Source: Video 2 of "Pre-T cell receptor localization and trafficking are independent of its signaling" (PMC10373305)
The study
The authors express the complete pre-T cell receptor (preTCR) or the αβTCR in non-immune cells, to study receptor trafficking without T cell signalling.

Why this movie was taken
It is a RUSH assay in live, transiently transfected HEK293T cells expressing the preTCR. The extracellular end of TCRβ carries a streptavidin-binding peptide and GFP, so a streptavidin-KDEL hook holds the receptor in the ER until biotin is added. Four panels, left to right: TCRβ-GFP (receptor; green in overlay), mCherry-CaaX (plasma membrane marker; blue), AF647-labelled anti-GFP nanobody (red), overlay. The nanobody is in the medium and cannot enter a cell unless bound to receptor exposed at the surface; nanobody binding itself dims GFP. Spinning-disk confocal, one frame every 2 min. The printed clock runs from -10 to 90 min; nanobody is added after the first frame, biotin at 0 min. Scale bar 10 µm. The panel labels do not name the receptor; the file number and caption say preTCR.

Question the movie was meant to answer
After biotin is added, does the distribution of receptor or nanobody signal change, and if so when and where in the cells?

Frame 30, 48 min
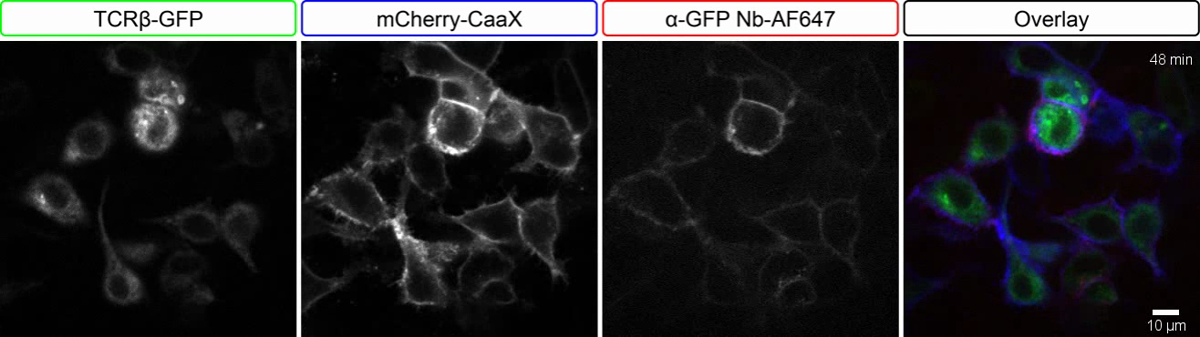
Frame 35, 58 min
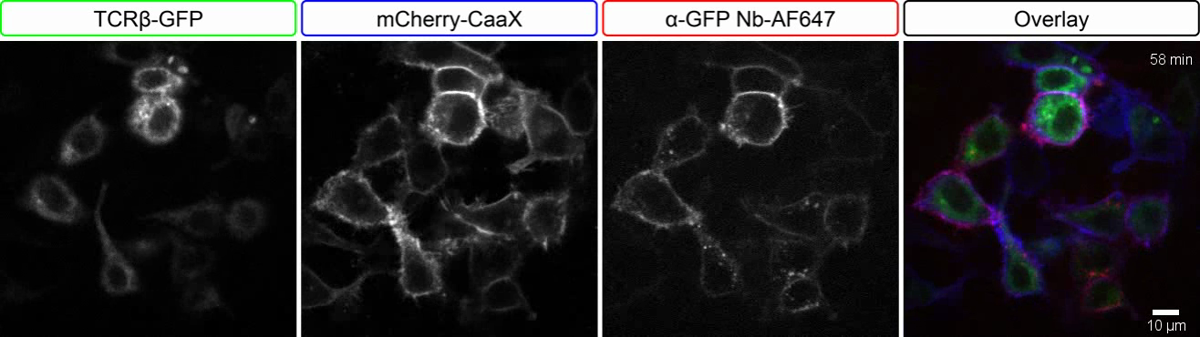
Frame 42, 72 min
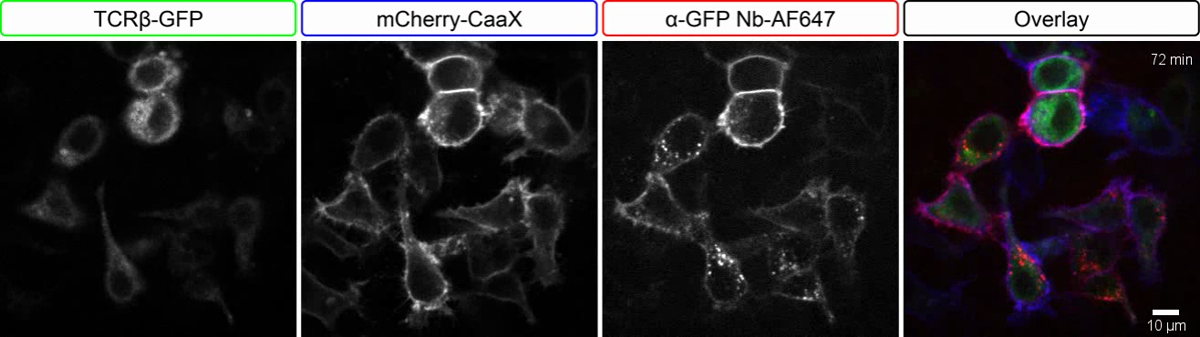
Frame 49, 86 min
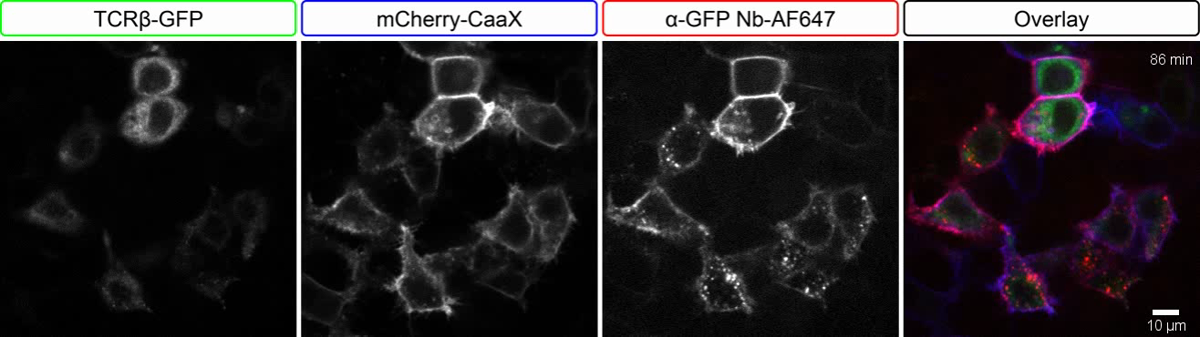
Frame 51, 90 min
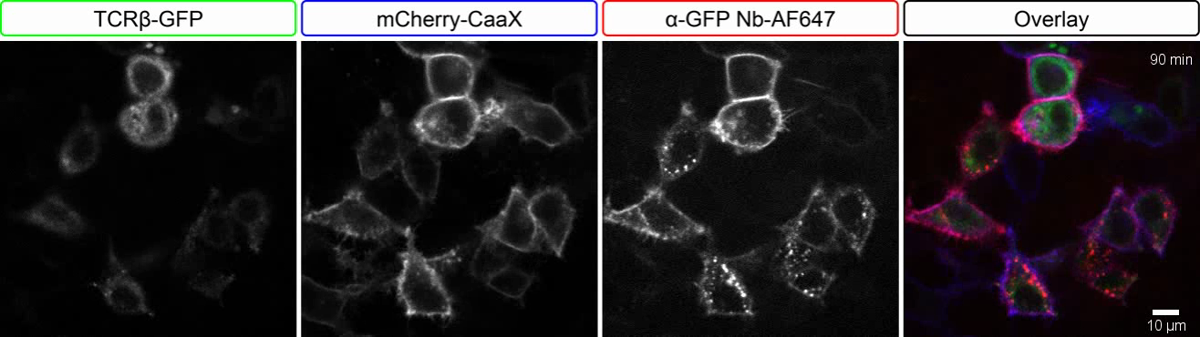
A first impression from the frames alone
Neighbouring cells divide the preTCR differently between surface and internal spots, and expression alone does not explain it. Seen: from 52 to 90 min the tailed and spindle cells fill with internal nanobody spots while their outlines stay moderate. The triangular cell, with broadly similar TCRβ-GFP, stays mainly edge-labelled with few deep spots. In the bright pair, the lower cell gains internal speckles from about 74 min, while the upper cell keeps a clean outline and almost no spots to 90 min. Inference: saturation of endocytosis at high expression cannot be the whole story. After transient transfection, each cell may make a different ratio of TCRβ, pre-Tα and CD3/ζ, so complexes of different composition may be taken in at different rates. Cell attachment, shape or cell-cycle state could also set endocytic activity.

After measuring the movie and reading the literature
Neighbouring cells show different amounts of internal receptor
In single optical sections, one cell out of three with similar receptor-GFP stays mostly edge-labelled by nanobody while the other two fill with internal spots; the mature receptor shows similar differences, and the cause is untested.

The tests that would decide this, z-stacks with surface stripping, transferrin and tagged subunits, cannot be run on the movie. What follows concerns visible puncta in one plane.

After biotin release the receptor binds nanobody at the surface and some enters the cell. One triangular cell looks different from two neighbours with similar GFP. It has 2, 2, 3, 4 and 8 internal puncta from 60 to 90 min; the tailed cell has 5, 11, 14, 18 and 17; the spindle cell 2, 7, 12, 2 and 10. After subtracting the noise floor, the triangular cell is below each neighbour in 20 of 22 frames even without normalising to the edge. The gap is about 6-9-fold at 56-60 min and 2-3.5-fold at the end. Cruder measures show less: 1.5-2.3-fold in pooled counts, and no separation in inner/edge means. The spindle cell's jumps show how far one plane can mislead.

In the bright pair the upper cell has no puncta in 5 of 5 frames. The lower cell does, from about 60 min, but 48% coincide with mCherry-CaaX against 10% by chance, so some may be folded or grazed membrane.

The reader's claim that expression alone does not explain every cell is supported on this small count. Across nine cells, brighter ones have a lower punctate-to-edge index (Spearman -0.80), but the relation is not significant without dividing by edge signal or without two badly outlined cells. Saturation is thus neither needed nor firmly excluded here; the paper's flow data find the loss rate equivalent at all expression levels (Fig. 4C).

The proposed cause, different subunit ratios, is untested. In Video 1, with alphabeta TCR, 3 bright cells have 0-2 puncta and 2 of similar GFP have 6-8, with positions followed by eye. One preTCR pair in Video 6 also differs. The pattern is therefore not confined to preTCR in the movies opened.

Plane is a serious confound: from 62 min the triangular cell's nuclear void is poorly resolved. In frames 30-36, mostly before that, it is still below the spindle cell in 7 of 7 frames and the tailed cell in 6 of 7, although the first two frames are near noise. Late surface arrival is not supported.

Fig. 3C prints this field, while the analysis averages foci by group. What remains new is a small per-cell comparison. I read it as ordinary variation in visible uptake, enlarged by single-plane sampling.

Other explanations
1. Expression-driven saturation alone: about 10%. For: GFP and normalised puncta are inversely ranked over 9 cells (Spearman -0.80, p 0.010). Weak: dropping two poorly outlined cells gives -0.68, p 0.09 (7 cells), and without dividing by edge signal -0.45, p 0.22 (9) or -0.21, p 0.65 (7), so much of the trend may come from the denominator. Against: T against 2 of 2 matched neighbours; V1's 5 cells; Fig. 4C, equivalent preTCR loss at all expression levels. A single curve with wide scatter is not excluded at this n.
2. Plane and endosome position alone: about 30%, evidence as above. 40x/0.75 air lens.
3. Different chain ratios: about 10%, unmeasured. For: CD3 chains and receptor are on separate plasmids in the BfA assay. Against: receptor vectors generally use P2A; pTa antibody uptake needs the full complex (Fig. S2A); alphabeta TCR shows the split too.
4. General endocytic activity, spreading or cell cycle: about 35%, unmeasured.
5. Later surface arrival in T: not supported; edge at frames 30-33 is T 29, S 21, tail 15.
6. mCherry bleed: unlikely; nanobody panel maximum 22-25 before nanobody while mCherry reaches 255.
Percentages overlap; several can act together.

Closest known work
Nearest paper opened: PMC10373305 (source). Same: these cells in Fig. 3C; uptake and loss against expression in Figs 2 and 4C. Differs: group or binned averages only. Left as new: a per-cell comparison of puncta in a few GFP-matched cells.
PMC2848047 (passages read): also concerns TCR complex composition and intracellular fate (forms with and without TRIM; TRIM escapes lysosomal degradation after stimulation). Differs: stimulated T cells, another subunit, no cell-to-cell comparison in those passages.
Searches on variability of endocytosis gave no direct match. That uptake varies with cell size, crowding and state is general knowledge, not verified in a paper here.

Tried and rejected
Inner/edge mean ratio and LoG counts: weak or no T contrast; they admit edge blur and ridges, so a two-way-curvature filter was used, but they remain results against a large gap. Two dim lower-right cells (B1, B2) were poorly outlined and not interpreted individually; they enter only the 9-cell correlation. Noise-floor subtraction, done on recheck, changed T below tail from 21 to 20 of 22 frames. The raw early index was partly noise divided by a small edge signal. Late arrival and bleed-through were not supported.

